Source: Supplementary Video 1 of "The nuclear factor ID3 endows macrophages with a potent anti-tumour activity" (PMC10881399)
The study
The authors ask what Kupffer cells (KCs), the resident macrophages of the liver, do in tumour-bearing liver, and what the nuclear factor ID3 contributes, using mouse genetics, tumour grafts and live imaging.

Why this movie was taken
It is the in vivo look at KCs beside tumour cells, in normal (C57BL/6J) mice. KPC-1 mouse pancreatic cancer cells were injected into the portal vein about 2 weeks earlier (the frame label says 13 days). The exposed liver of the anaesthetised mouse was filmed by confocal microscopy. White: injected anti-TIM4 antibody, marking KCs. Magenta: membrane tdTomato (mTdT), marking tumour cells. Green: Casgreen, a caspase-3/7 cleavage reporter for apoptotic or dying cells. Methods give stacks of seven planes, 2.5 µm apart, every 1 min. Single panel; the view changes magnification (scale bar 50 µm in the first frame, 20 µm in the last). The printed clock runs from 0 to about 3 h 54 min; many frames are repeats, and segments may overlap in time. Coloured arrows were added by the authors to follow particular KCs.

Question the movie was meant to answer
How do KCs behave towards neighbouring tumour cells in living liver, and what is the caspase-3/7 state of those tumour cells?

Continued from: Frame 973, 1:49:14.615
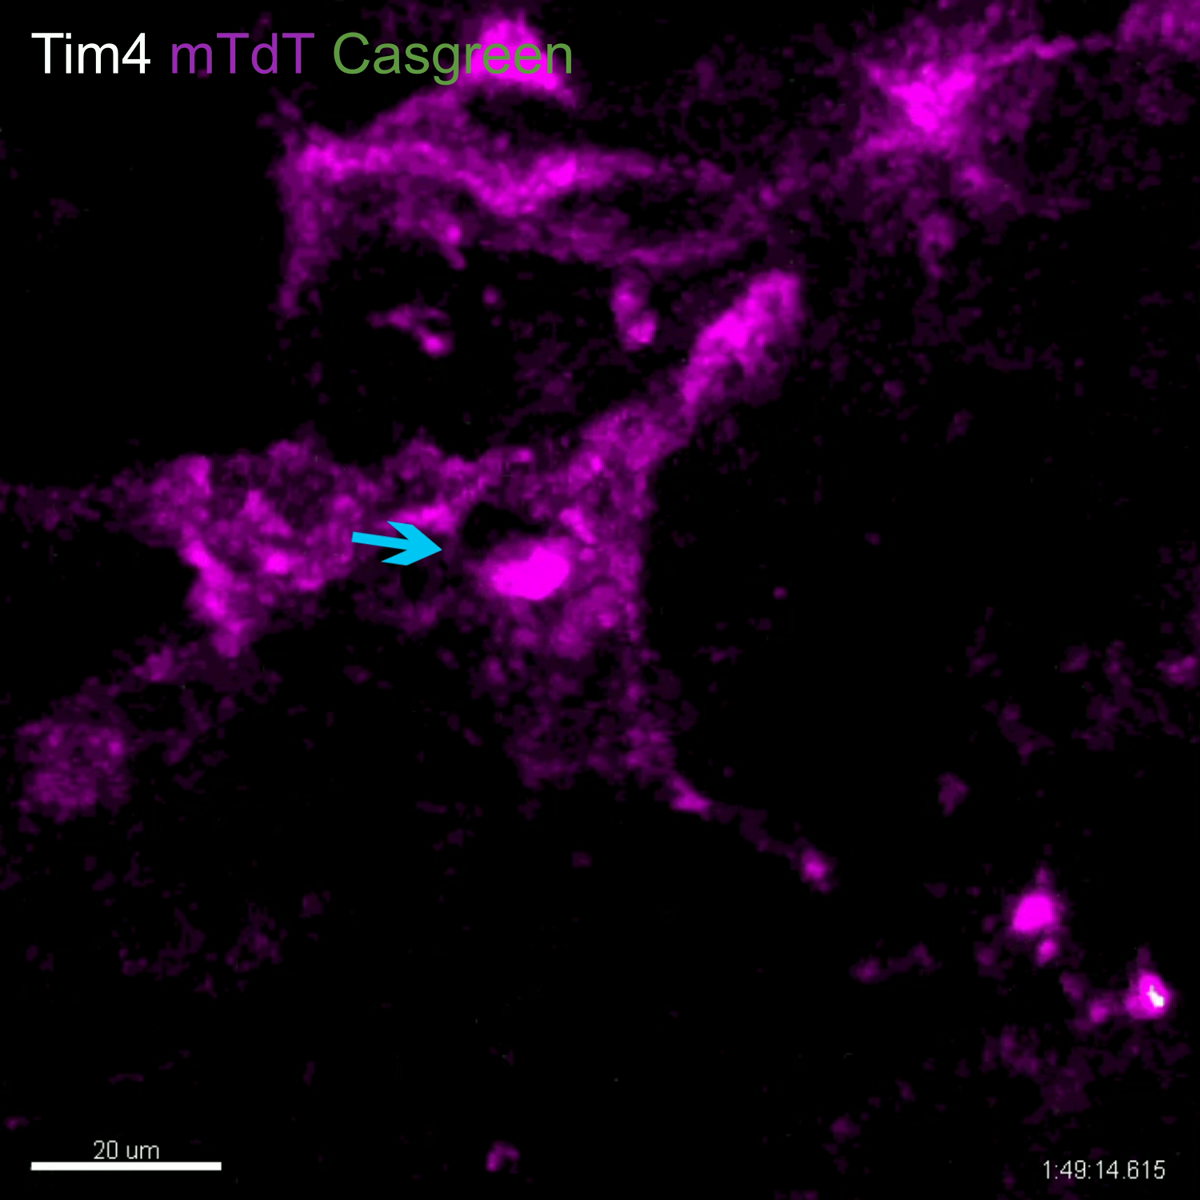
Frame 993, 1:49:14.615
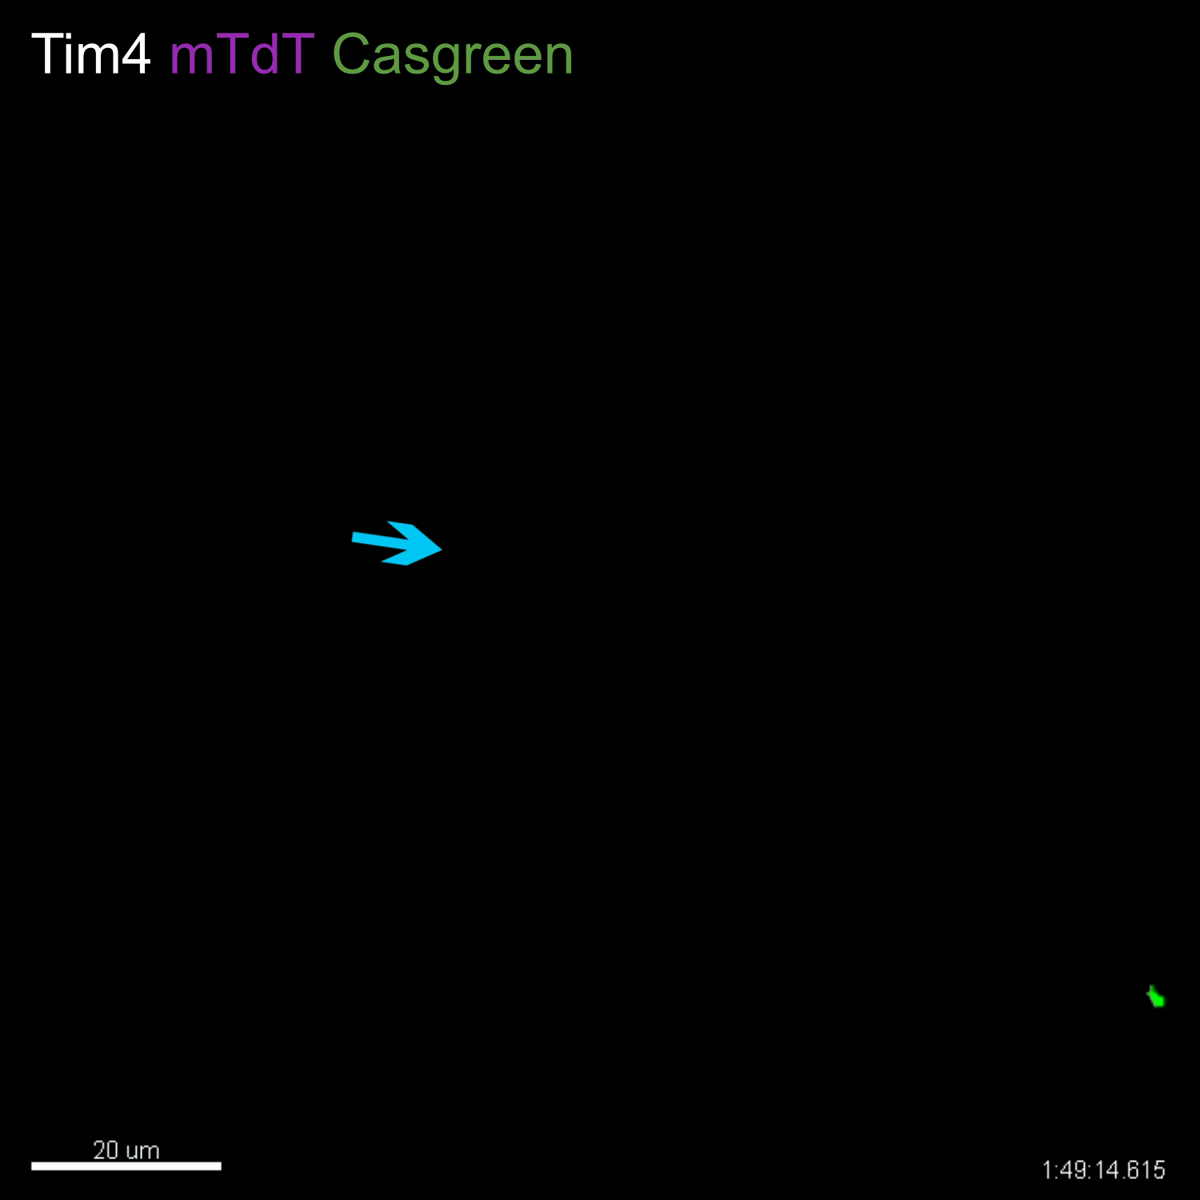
The contacted tumour structure still shows no detectable caspase-3/7 activity after nearly two hours under the Kupffer cell. The clock has not advanced, but Casgreen alone now stays dark, even after strong brightening, across the condensed oval, the surrounding sheet, the bridge and the stretched strip. The condensation, stretching and thinning of processes since the last Casgreen-only view therefore went ahead without visible executioner caspase signal. This argues against the Kupffer cell simply clearing a tumour cell already in late apoptosis, and fits mechanical reshaping or nibbling of a caspase-negative cell.

The tdTomato fragment within the compact neighbouring Kupffer cell is also dark. Many caspase-3/7 dyes shine only when bound to DNA; if Casgreen works this way, fragments without a nucleus could stay dark regardless.

The debris beyond the process tip keeps its roughly 2 µm Casgreen-bright core. The two small puncta seen at 55 minutes are no longer evident, so they were probably passing debris rather than the start of death in the target.

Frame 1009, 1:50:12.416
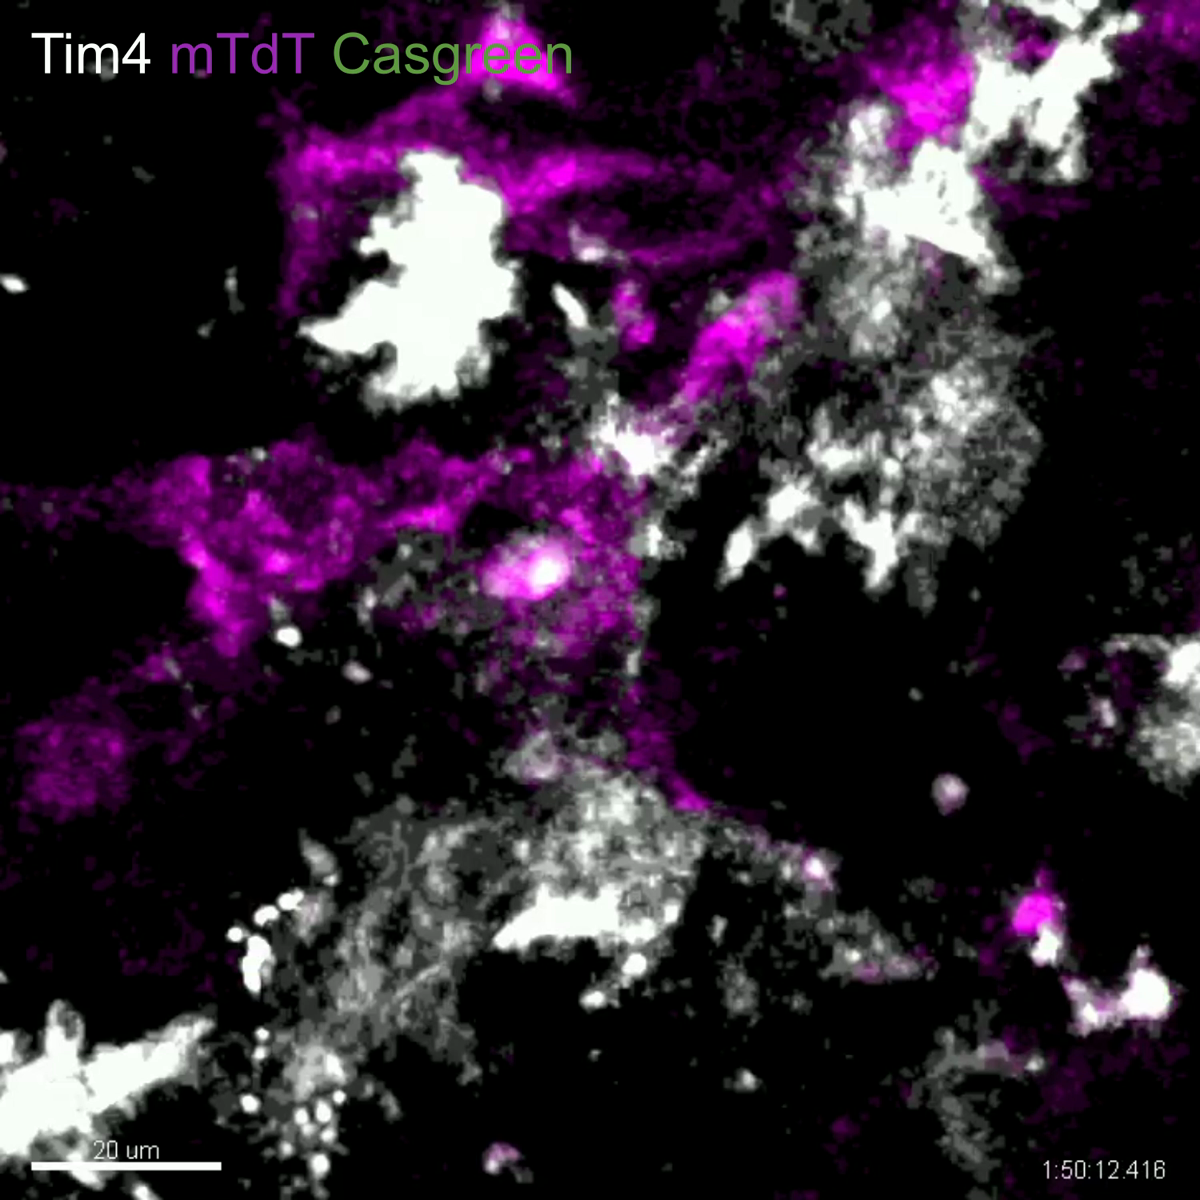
The Kupffer cell holds both ends of the tumour structure through this next minute, with no clear new step toward engulfment. The upper strip is still nearly 20 µm long, and the lower oval is still about 7 × 10 µm, with TIM4 concentrated at one end. Such stability suits a slow, sustained grip better than rapid uptake, although one sampling interval is too short to exclude gradual processing.

With TIM4 visible again, its dense patch lies over the narrow bridge where the strip meets the lower sheet, and patchy TIM4 continues along the strip's sides. The macrophage is therefore well placed to pinch or pull this junction, probably through adhesion and actin contractility, but no break is visible.

The small tdTomato body beside the strip carries little TIM4 over most of its surface, which weakens the idea of an ingested fragment; it may be a tumour process crossing the focal planes. Restored TIM4 makes this view uninformative about weak Casgreen.

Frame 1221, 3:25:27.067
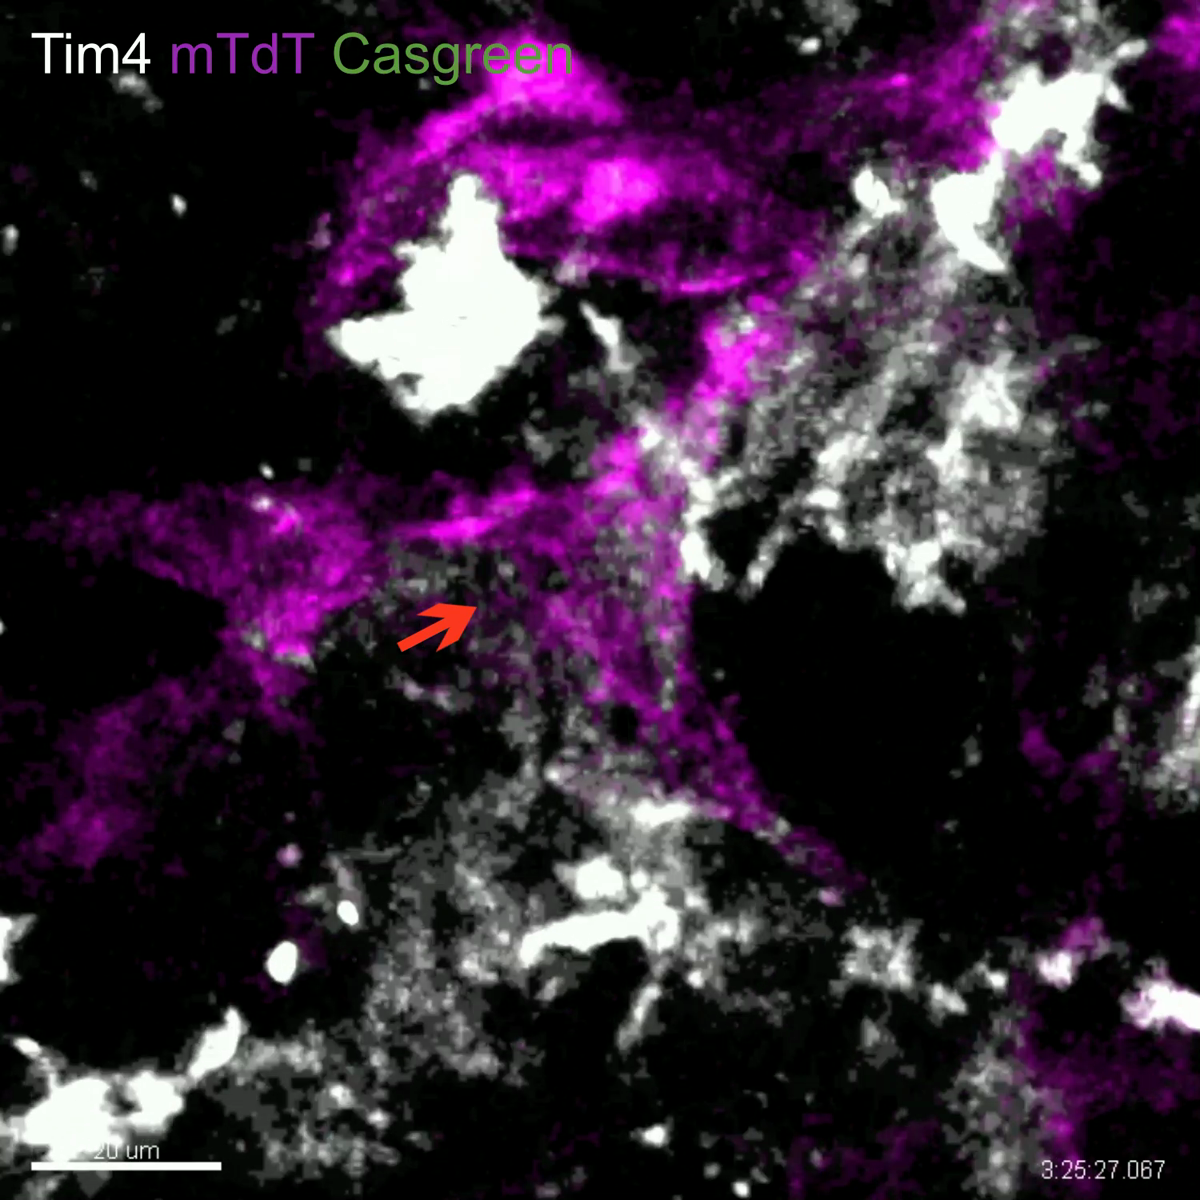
The tumour structure under the Kupffer cell survives and spreads again, so the contact looks like prolonged holding, with perhaps some nibbling, rather than whole-cell engulfment. The compact tdTomato body with its TIM4-rich core fades from about 1:57 and is gone by about 2:12, and the dark space beside it later goes too. The macrophage may have digested the body or carried it away, but unfolding back into the tumour membrane or leaving the imaged depth is equally plausible.

The Kupffer cell's strongest move comes later. From about 2:54, TIM4 builds up over the neck between strip and sheet and spreads into a star-shaped mass with several projections, its dense area rising from about 20 to 160 µm² by 3:12. Within four minutes it shrinks back to about 45 µm². This probably records a surge of macrophage membrane over the tumour neck, though a process passing through focus could contribute; the tumour link reappears intact afterwards.

From about 2:40 to 3:09 the tumour cell's thinned process thickens into a continuous, brighter strand, probably through renewed actin-driven protrusion, but it reaches only about two thirds of its original length. No separate Casgreen signal appears over exposed tumour membrane, consistent with a living target.

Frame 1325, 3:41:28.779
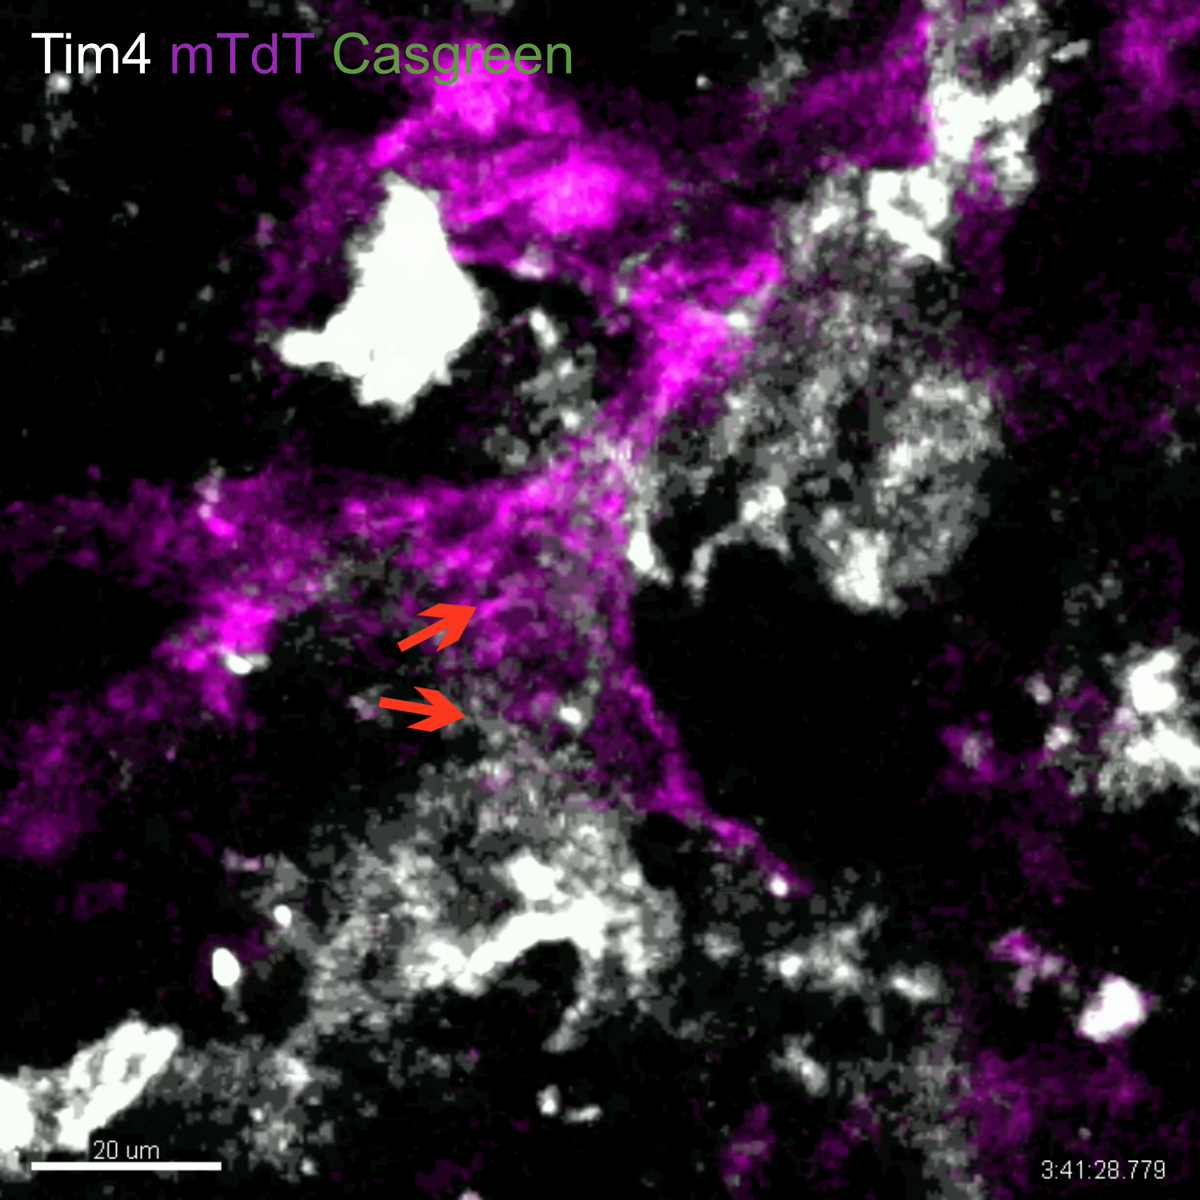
The tumour structure is still alive-looking and remodelling under Kupffer cell contact, and it now seems to connect with its tumour neighbour. The exposed upper strip varies between about 3 and 6 µm in width as TIM4 shifts over it. With TIM4 hidden it is a stout stalk about 7 µm wide, and tdTomato runs from the overlying tumour mass through it into the lower sheet. The apparent sudden widening is therefore largely uncovering. The join suggests adhesion between tumour cells, although overlap in depth could mimic it and its age is unknown.

The sheet stays broad while its long process narrows to a fine tip, probably by retracting or stretching. The second arrow marks the border where a neighbouring Kupffer cell's TIM4-positive lamella meets the sheet's underside, so at least two macrophages may share this target without enclosing it.

Two tdTomato bodies, about 3 and 5 µm across, lie within the footprint of the compact, TIM4-bright Kupffer cell, as similar bodies did earlier in the recording. They are probably retained tumour membrane, though autofluorescent lysosomes remain possible. The TIM4-hidden view shows no Casgreen, but the formerly positive debris is dark too, so it cannot confirm the target's caspase state.

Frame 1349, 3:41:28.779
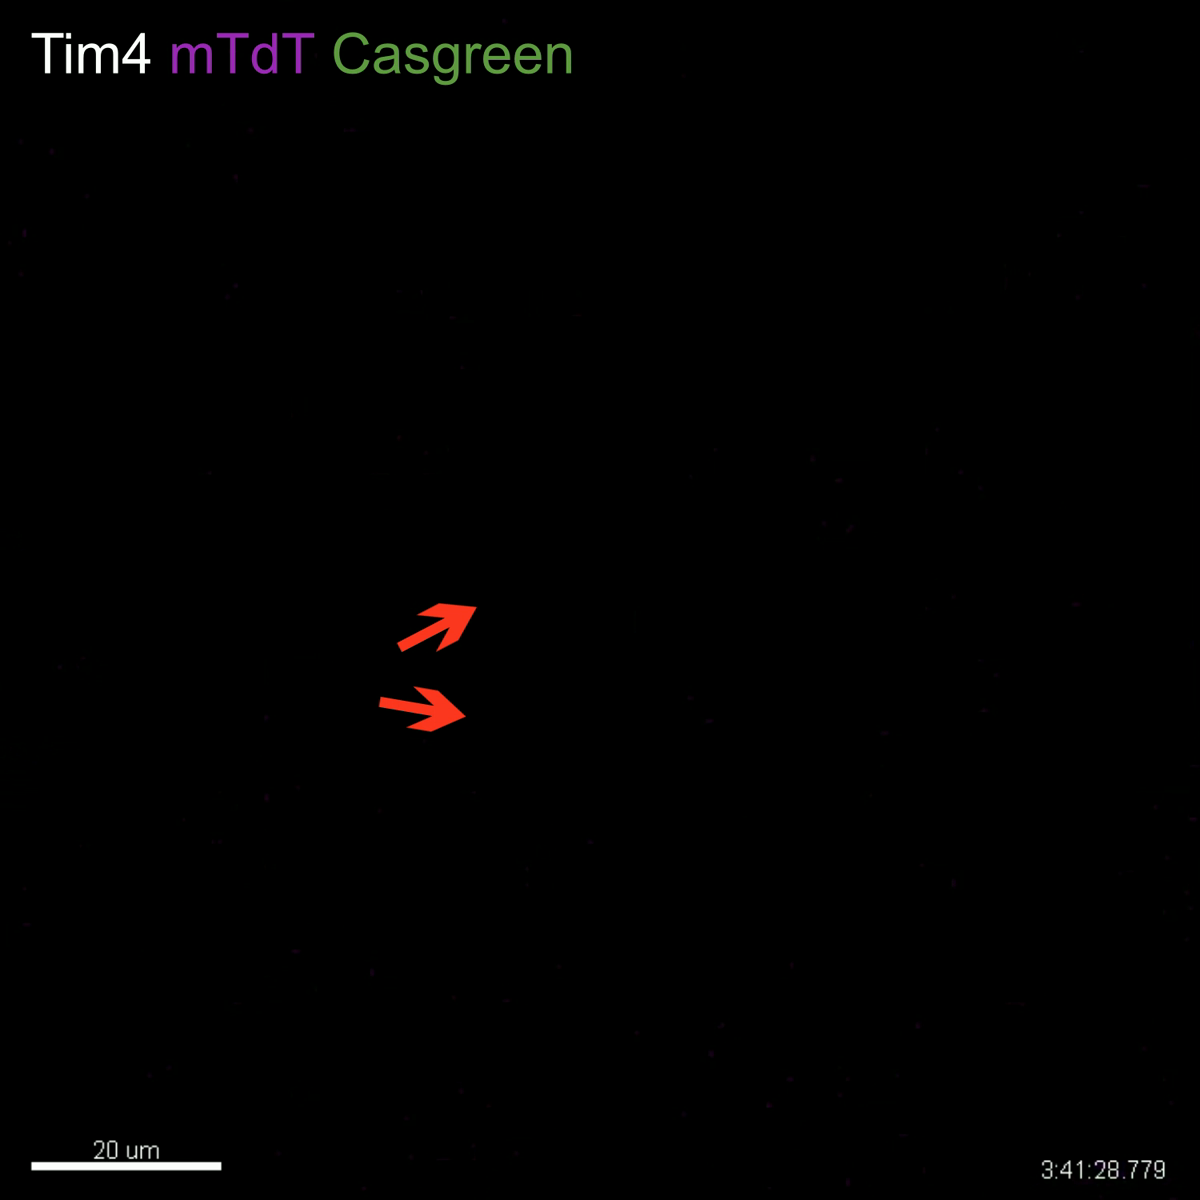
The tumour structure still gives no detectable caspase-3/7 signal after about 3 h 40 min beside Kupffer cells. The clock has not moved, and Casgreen alone is dark over the stalk, the sheet, its thin process and both arrowed contacts, even after strong brightening. Together with its continuous membrane and recent reshaping, this fits a living cell that is probably being held or nibbled. The dark view is weaker evidence than the earlier ones, because nothing in the field is Casgreen-positive, so dye loss, bleaching, a dimmer display or a depth shift could hide a weak signal.

A compact TIM4- and tdTomato-positive body remains near the old debris site. Whether it has truly lost its Casgreen or its bright core lies out of the imaged planes cannot be told here. The two small tdTomato bodies inside the compact Kupffer cell are also dark and do not copy its TIM4 outline, so bleed-through is less likely and retained tumour membrane more plausible.

